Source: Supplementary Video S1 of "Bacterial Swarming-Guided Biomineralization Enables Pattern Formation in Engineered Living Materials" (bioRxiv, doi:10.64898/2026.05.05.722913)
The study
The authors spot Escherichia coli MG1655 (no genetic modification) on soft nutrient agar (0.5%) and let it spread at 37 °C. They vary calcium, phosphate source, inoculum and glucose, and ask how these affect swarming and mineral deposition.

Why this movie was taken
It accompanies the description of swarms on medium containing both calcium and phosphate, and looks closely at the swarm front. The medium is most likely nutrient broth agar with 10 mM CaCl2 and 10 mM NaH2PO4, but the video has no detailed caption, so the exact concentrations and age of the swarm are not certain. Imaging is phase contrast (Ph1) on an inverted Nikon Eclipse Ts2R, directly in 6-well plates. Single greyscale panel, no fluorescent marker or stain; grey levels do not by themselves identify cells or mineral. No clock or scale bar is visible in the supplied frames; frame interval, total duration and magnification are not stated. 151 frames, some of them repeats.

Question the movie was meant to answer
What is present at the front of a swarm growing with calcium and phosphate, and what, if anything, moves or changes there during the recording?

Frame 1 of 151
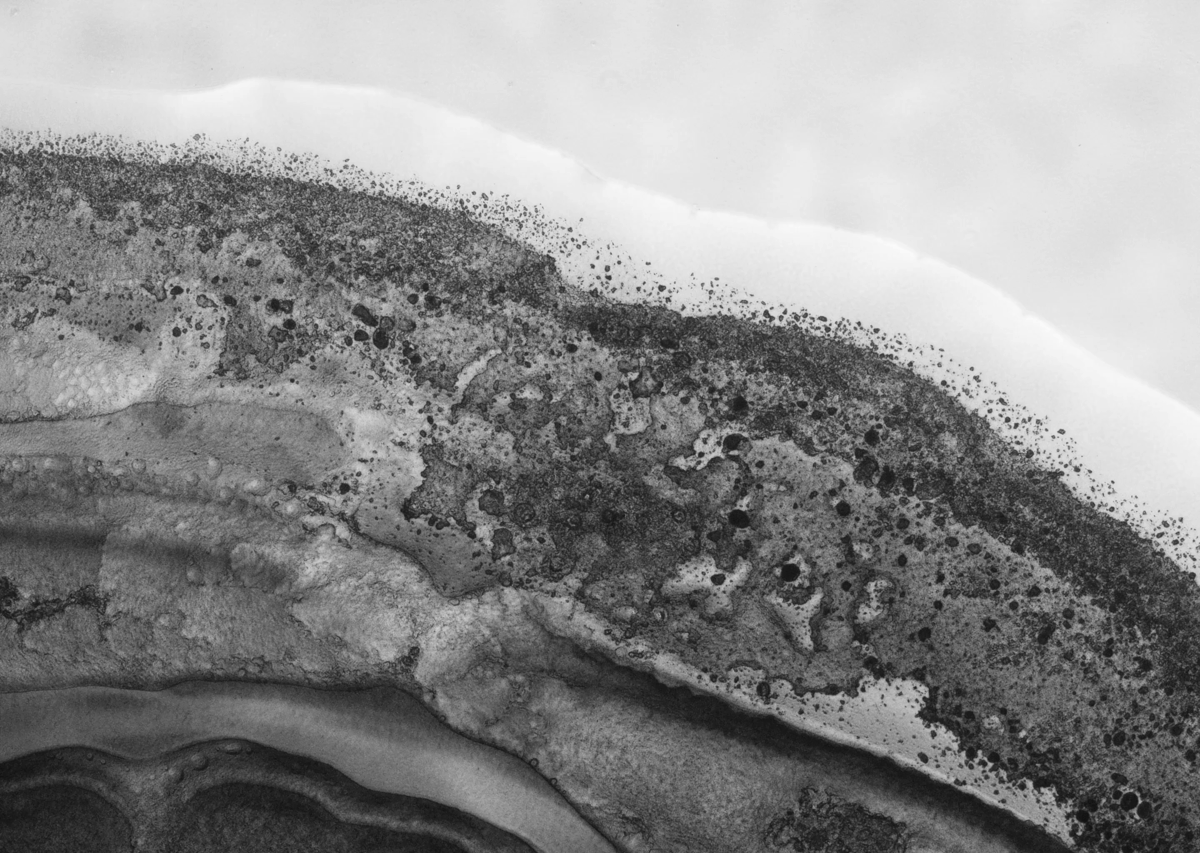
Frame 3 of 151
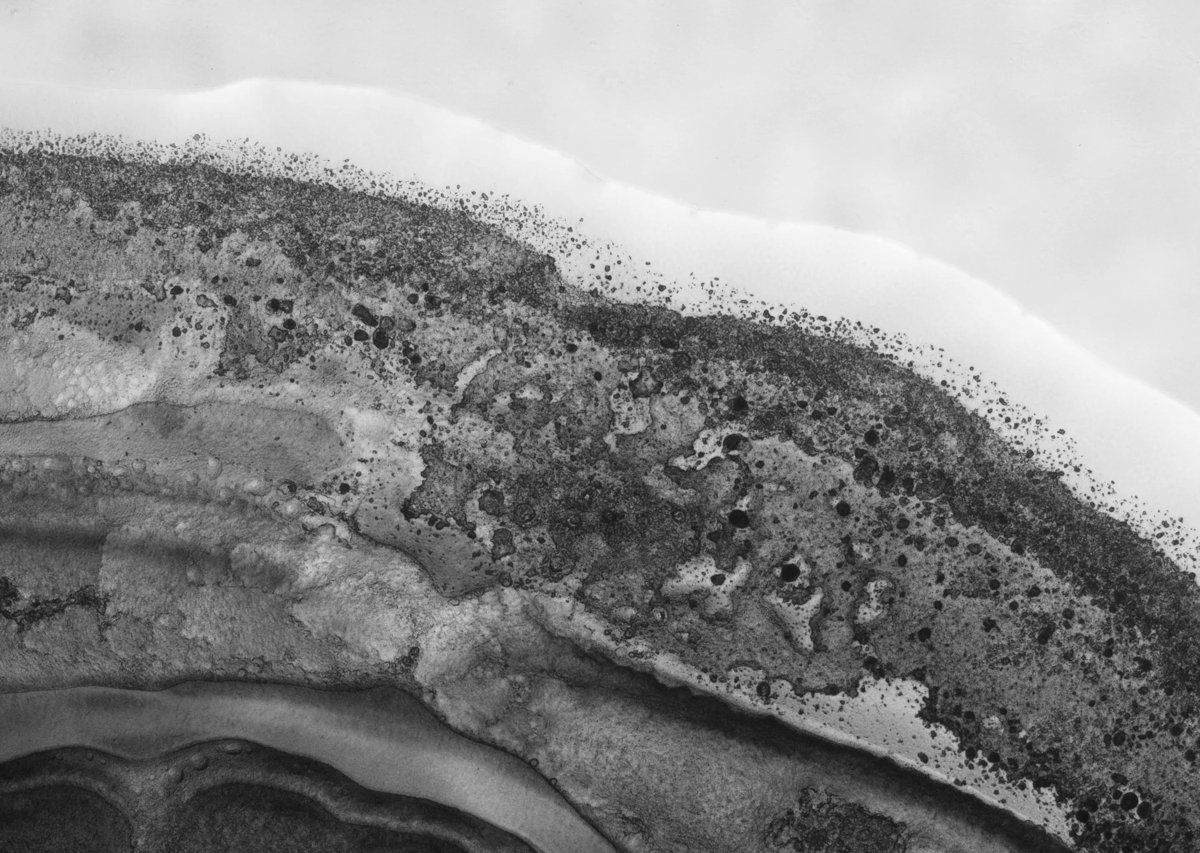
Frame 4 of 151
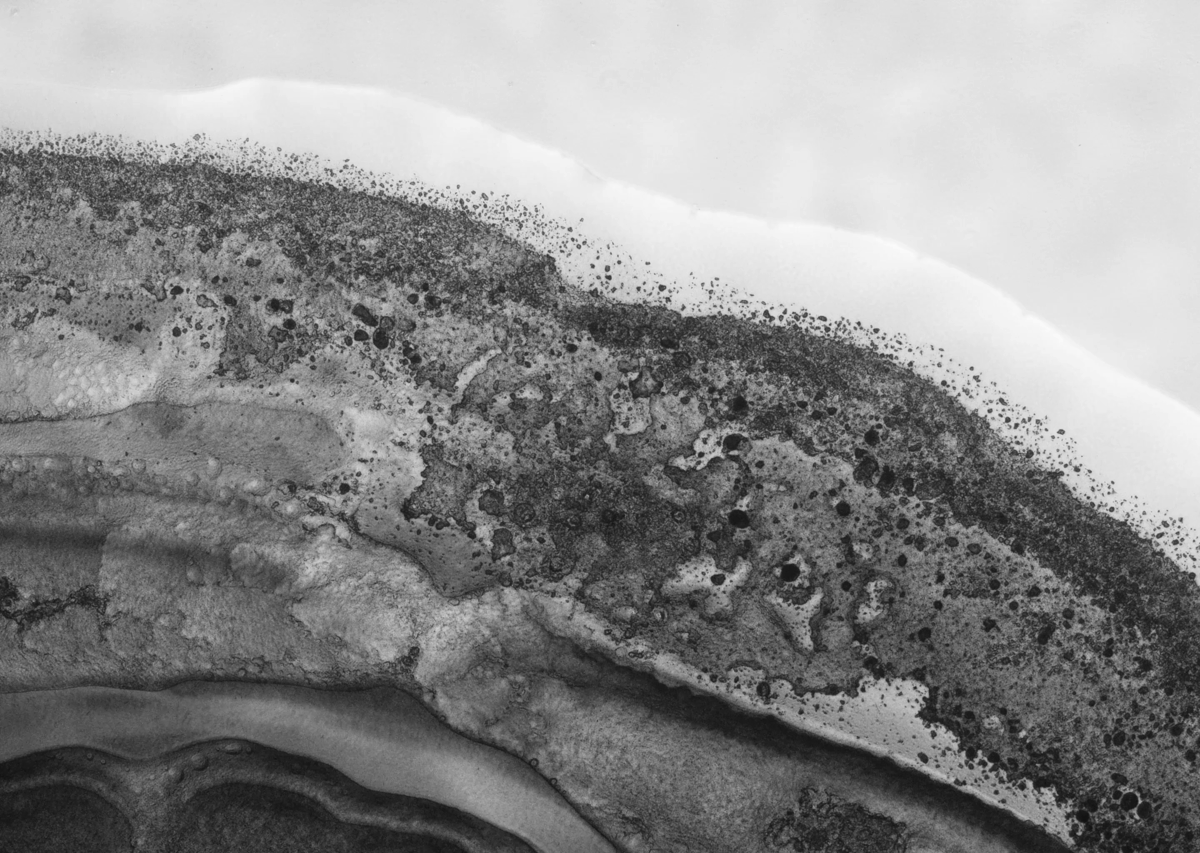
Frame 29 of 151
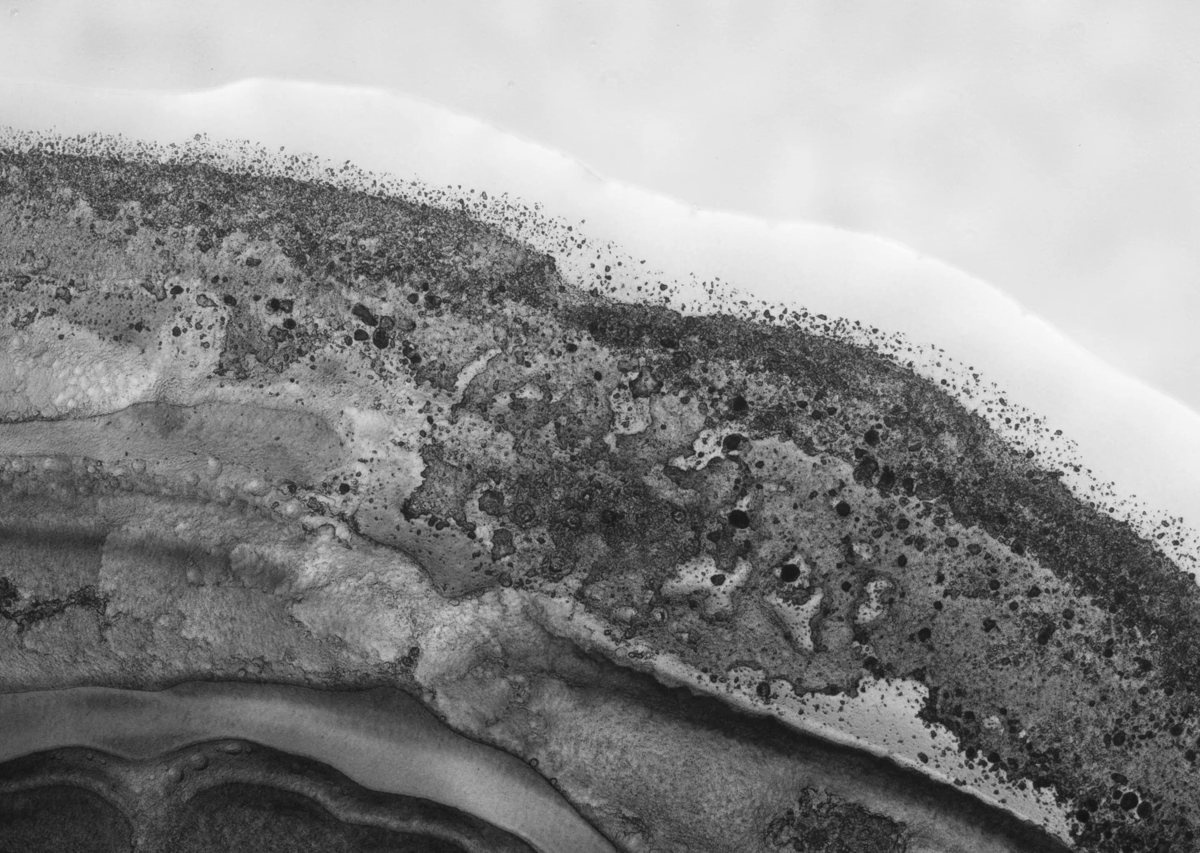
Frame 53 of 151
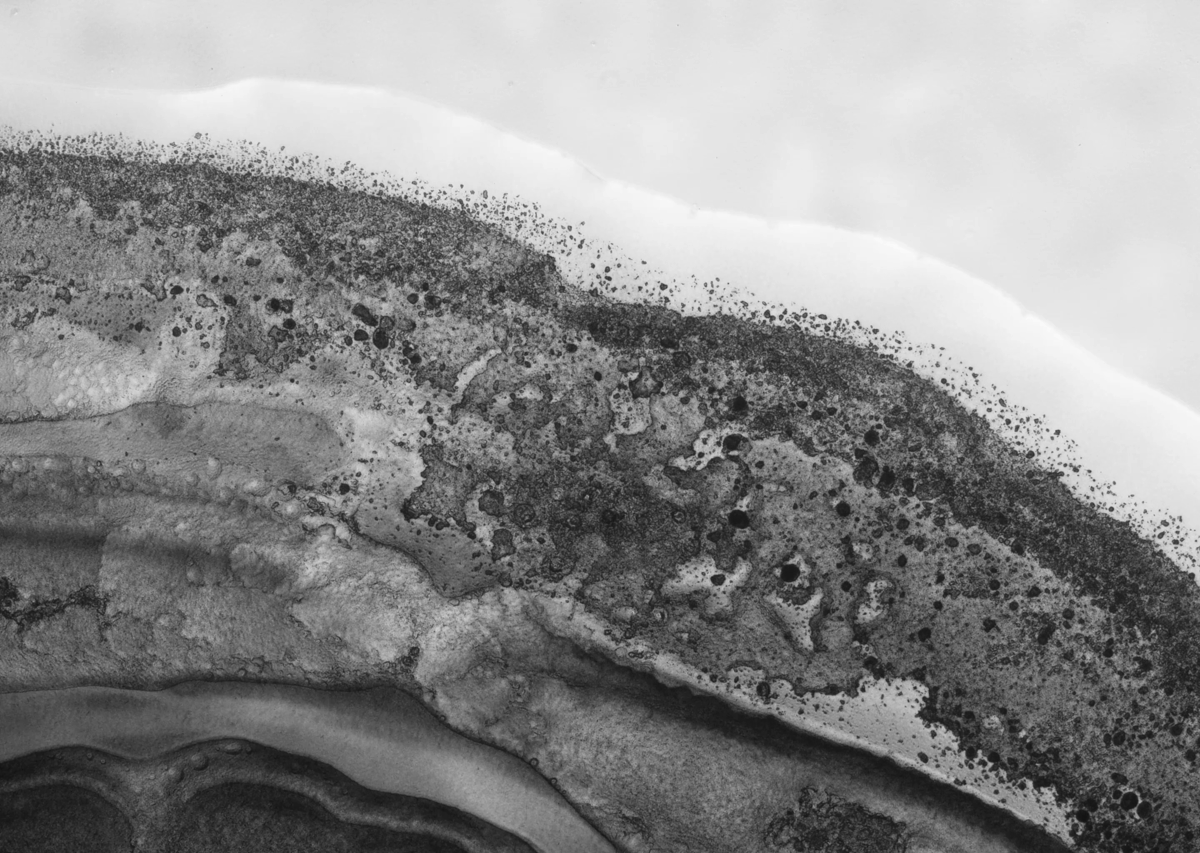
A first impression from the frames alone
Similar small grains are mobile ahead of the belt but immobile in the pale gaps. Seen: leading grains shift relative to one another, turn, and end typically about two fifths of a grain's width from where they began after drift removal. Similarly small and isolated grains in the pale gaps keep their places throughout. Mobility drops sharply at the outer rim of the belt, so size and crowding alone do not explain it. Inference: the fringe is an active or liquid zone, while the gap floors are drained, sticky or cemented, so particles would be captured as the rim of the belt reaches them. If the grains are mineral, they exist as loose particles before being locked in, which differs from mineral growing in place in a fixed matrix.

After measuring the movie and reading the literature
Grains jostle at swarm edge, frozen behind it
In the one available movie of an E. coli swarm edge on calcium-phosphate agar, small grains ahead of the dense belt jostle and turn, while similarly small and crowded grains in pale patches behind it show no detectable movement.

What causes the contrast, and whether grains pass from one state to the other, could not be tested here: there is one movie, no frame rate or scale, no non-motile control and no long recording. The contrast itself is clear.

An E. coli swarm on calcium-phosphate agar carries dark grains at its edge. I followed 96 of 105 selected grains ahead of the dense belt and all 105 selected in pale gaps behind it, each typically five pixels wide. Fringe grains ended a median 1.98 pixels from their start, 0.36 of a grain width; gap grains 0.25 pixels, about the measurement floor. In 81 of 84 pairs matched for size and crowding the fringe grain moved further. Elongated fringe grains turned by about 19 degrees, gap grains by 2. The split is not perfect: 11 of 96 fringe grains ended no further away than the most displaced gap grains, and some are quiet for part of the movie. Gap grains do follow a late shift of the whole field, so video compression has not simply frozen them.

Pixel fluctuation collapses over about three grain widths at the rim, though grains in that strip were not tracked. Within the fringe, mobility is greatest at the outer edge.

Fringe grains move mostly independently and without net drift, which favours particles loose in liquid over light bent by a moving film. Over short times they move more persistently than a thermal walk, which suggests pushing by cells or flows. Against that, motion becomes confined at longer times, compression may exaggerate persistence, and no cells are resolved. I give active driving 60%.

Capture by an advancing belt is unproven. The rim shows no consistent advance, and I did not test grain by grain whether any stays caught. Gap grains may have grown where they lie, or sit within the agar; a drained floor cannot be told from a sticky or cemented one. That grains are mineral rests on the authors' dried-sample analysis.

The authors already describe mineral particles in the liquid film of this video and immobile older rings. The text and figures I could see contain no comparison of grain motion; their supplementary figures could not be displayed. The nearest work opened tracks added nanorods in fluid at a B. subtilis swarm edge; another describes a wet leading edge that drains behind. What remains new is a paired measurement of similar grains on both sides of the rim, in one movie: solid but modest.

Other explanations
1. Size or crowding alone: rejected as sufficient (81 of 84 matched pairs). Crowding does correlate with lower fringe mobility (rho -0.37), mostly shared with distance from the rim (partial -0.04).
2. Drift, rotation, tracker error: rejected; after an affine fit the medians are 1.99 versus 0.25 px. The 9 lost fringe tracks were not examined.
3. Refraction through a moving film: about 5%. Neighbours move largely independently and grains turn. Against this rejection: a small correlation (about 0.07) persists at 120-250 px, and shifts fitted to the outer film reach 0.9 px, though its faint gradients constrain them poorly.
4. Compression freezing the interior: unlikely for grains, since gap grains follow the late 1.4 px shift. It could hide faint cell shimmer, so unseen cell motion inside proves nothing.
5. Gap grains embedded in agar or at another depth: about 20%; they look sharp in the same plane, but depth was not measured.
6. Thermal motion in liquid: about 35%; disfavoured by the slope, not testable without frame rate and scale.
7. Gap grains grown in place and never mobile: about 40%, not excluded. It concerns origin and can coexist with 5 or with a fixed floor.

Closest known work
NEAREST: PMC6881698 (opened, passages read). Gold nanorods in fluid near a B. subtilis swarm edge are superdiffusive (exponent 1.38); it also reviews MgO particles that are superdiffusive on some swarms and only diffuse within a small region on others (Zhang 2010). Same: passive particles agitated in swarm-edge fluid. Different: added tracers, no mineral, no paired fixed grains behind the edge.

PMC4613199 (opened, passages): beads in B. subtilis swarm fluid; cites beads immobilised at the upper surface of E. coli colonies. Different: no like-sized pairing across a rim in one field.

PMC12632270 (opened, passages): E. coli and Salmonella edge bulge, water drawn from agar at the front and returned behind, about a 20 um drop. A possible mechanism for wet rim and drained rear; but flagella-independent and sugar-supported, whereas glucose suppresses spreading in the source paper.

PMC5296600 (opened, passages): B. subtilis swarmers leave quiescent descendants; cells, not grains.

PMC12808131 (opened, passages): hydroxyapatite in E. coli biofilm; no mobile grains in the passages searched.

PMC7963483 (abstract only): swarm-to-biofilm transition under antibiotic.

LEFT AS NEW: the measured contrast between similar grains on the two sides of the rim of a mineralising swarm, in one movie.

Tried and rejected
Drift, rotation, repeated frames, tracker slip, size, crowding and neighbour-shared motion: none removes the contrast. Outward transport: none. Preferred sliding along the outer boundary: none, radial and tangential motion are about equal. Mobility uniform within the fringe: rejected, it rises outward. Rim advance: no consistent shift. Searches for mineral grains carried and trapped by swarms: no match. The E. coli upper-surface paper did not appear in the search, and a paper on flagellated bacteria orbiting particles in a thin film was unavailable, so the nearest prior work may be missed.

